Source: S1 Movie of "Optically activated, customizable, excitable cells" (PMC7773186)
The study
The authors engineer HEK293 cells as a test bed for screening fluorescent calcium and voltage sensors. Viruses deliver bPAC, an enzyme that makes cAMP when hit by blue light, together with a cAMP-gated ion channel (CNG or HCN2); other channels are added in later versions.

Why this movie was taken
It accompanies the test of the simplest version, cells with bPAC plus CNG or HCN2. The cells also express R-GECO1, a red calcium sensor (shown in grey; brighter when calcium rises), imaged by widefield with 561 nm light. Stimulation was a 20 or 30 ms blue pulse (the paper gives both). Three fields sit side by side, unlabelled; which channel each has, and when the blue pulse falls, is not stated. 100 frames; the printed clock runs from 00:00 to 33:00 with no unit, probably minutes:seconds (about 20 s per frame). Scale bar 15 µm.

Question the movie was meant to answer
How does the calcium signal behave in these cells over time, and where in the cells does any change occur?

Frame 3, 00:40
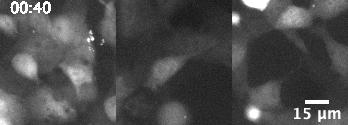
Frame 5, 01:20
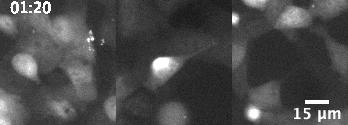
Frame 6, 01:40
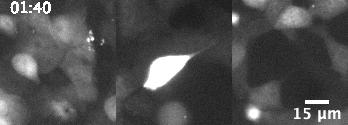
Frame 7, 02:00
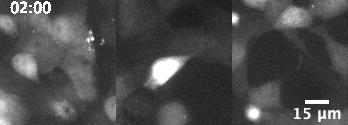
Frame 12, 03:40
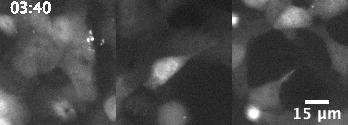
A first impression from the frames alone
A long thin bridge between cells may be visible only when parts of it fill with calcium. Seen: thin segments light separately along what looks like one curved path. Upper parts or a spot near the upper cells light at 00:40, 02:00, 05:00, 08:20 and 12:00, and an arc across the gap lights at 25:20. A straight process from the lower cell's corner lights at 03:40 and 08:00. From 08:00 to 08:40 the notes record the lower process, then the upper spot, then only the outer part of the process. Cell bodies hardly change in most of these events. Inference: the pieces could belong to one tunnelling-nanotube-like bridge, or to two opposed processes, with local calcium events that stay in segments or travel along it. A dim thin structure would be missed at rest, so the sensor may be exposing a hidden connection. Continuity is not shown in any single frame.

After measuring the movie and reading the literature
Calcium flashes reveal a thin thread between cells
In one gap between engineered human kidney cells, six clear calcium flashes in 97 usable frames lit different stretches of the same thin, bent track about 37 micrometres long, part of it almost invisible otherwise, while the measured cell bodies stayed near baseline; whether it is one bridge or two processes that meet cannot be told.

What cannot be tested comes first: no membrane marker, dye transfer or fast imaging exists here, so an open bridge is unproved. The one test I could run on my earlier preference, that events stop at the bend, came out against it: 4 of 6 events end near the bend, no more than random placement gives (p = 0.33).

What is seen is firm but small: one thread, one field. A gap between cells that looks empty in most frames contains a thin bent track about 37 um long, from the corner of the lower cell to a spot beneath the upper cells. Six of 97 usable frames show a clear lit stretch of it, each for one frame. Seven displaced copies of part of the path gave no frame above z 5, and drift is negligible.

Two details change the first reading. At 08:00 the lower process and the arc light together, through the bend and without a dark break, covering about 60% of the track; at 12:00 most of the rest lights together with the spot. No frame shows it all. And the broad upper piece at 00:40 and 02:00 belongs to a separate, straight dim strip.

The lower part is a process visible at rest. The arc is almost invisible between events, its ridge only about 0.4 counts, so there the sensor does reveal something otherwise missed. In the six clear events the lower cell stays within 1.6% and the upper within 0.5%; yet the corner at the base of the process rises 7.8% at 03:40, and at 00:40 the lower cell itself rises 6.4%. Local events in thin processes are therefore the best reading. Two processes that meet and one continuous bridge are about equally likely; the margin of a dim flat cell is possible for the arc. Travel along the thread cannot be judged at 20 s per frame.

None of five other movies shows a clean repeat. In S4 one thin link flashed twice, both times with its neighbours; three movies were only projected. In the middle field of S1 a process tip brightens while its soma does not.

The paper reports 20 s subcellular flashes of unknown source but no thread. S2 Fig has the same 33 min span as this movie, so the cells' exact channels are uncertain. The nearest paper I opened shows calcium crossing nanotubes from a stimulated cell (PMC3310865); a closer one by title could not be opened. What is new is one example, cause untested.

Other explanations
1. Margin of a dim flat cell forms the arc, about 12%. For: the arc lies on the left slope of the dim strip (row 56: strip peak about col 75, arc about 68); at f7 strip and arc light together. Against: the arc leaves the strip at both ends and lights without it in f25, 27, 37, 77.
2. Processes growing and retracting, about 2%. Against: lower process present at rest; the arc would have to run 10-20 um out and back within 20 s on one track.
3. Noise, drift, compression, arrows, about 1%. Against: displaced paths, negligible drift, arrow frames excluded.
4. A wave through f25, 26, 27: not supported. Lower+arc, spot, then arc is no ordered advance, and 20 s sampling cannot test it.
5. Signals coupled across the track: not shown. With 2 lower events and about 6 arc events in 97 frames, one coincidence (f25) is expected about 12% of the time by chance (my arithmetic).

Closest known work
Nearest opened: PMC3310865, ARPE-19 nanotubes carrying a calcium rise from a mechanically stimulated cell to its partner. Same: calcium seen in thin links between cells. Differs: it starts and ends in cell bodies, tubes are straight. PMC3469499 (opened): neuron-astrocyte nanotubes pass depolarisation and calcium; differs likewise. PMC9551289 (opened): HEK293 cells form nanotubes, described as thin and straight; no calcium imaging in the passages read. Smith, Shuai and Parker 2011, 'Active generation and propagation of Ca2+ signals within tunneling membrane nanotubes', is cited in PMC3310865 and may already cover the general phenomenon; I could not open it. Listing only: PMC5702060, PMC6127726 (calcium puffs in HEK cells), PMC8806189 (compartmentalised transients in Mueller glia). Left as new: only this instance, body-silent partial flashes on one thread in cAMP-actuated HEK cells.

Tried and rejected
Bend as a boundary: tested, not supported (p = 0.33); withdrawn. Lower process retracting after frame 45: rejected, it shifts sideways by about 1 um. Wave f25-27: disordered and untestable. Broad f3/f7 upper segment as part of the bridge: rejected. f3 as clean evidence: rejected, the lower cell and background rise too. S4 link as a repeat: rejected, neighbours fire. First traced path was 1-2 px off and was redrawn. The path was drawn from event frames, so z on it is favoured; null paths were fixed shapes, not optimised.

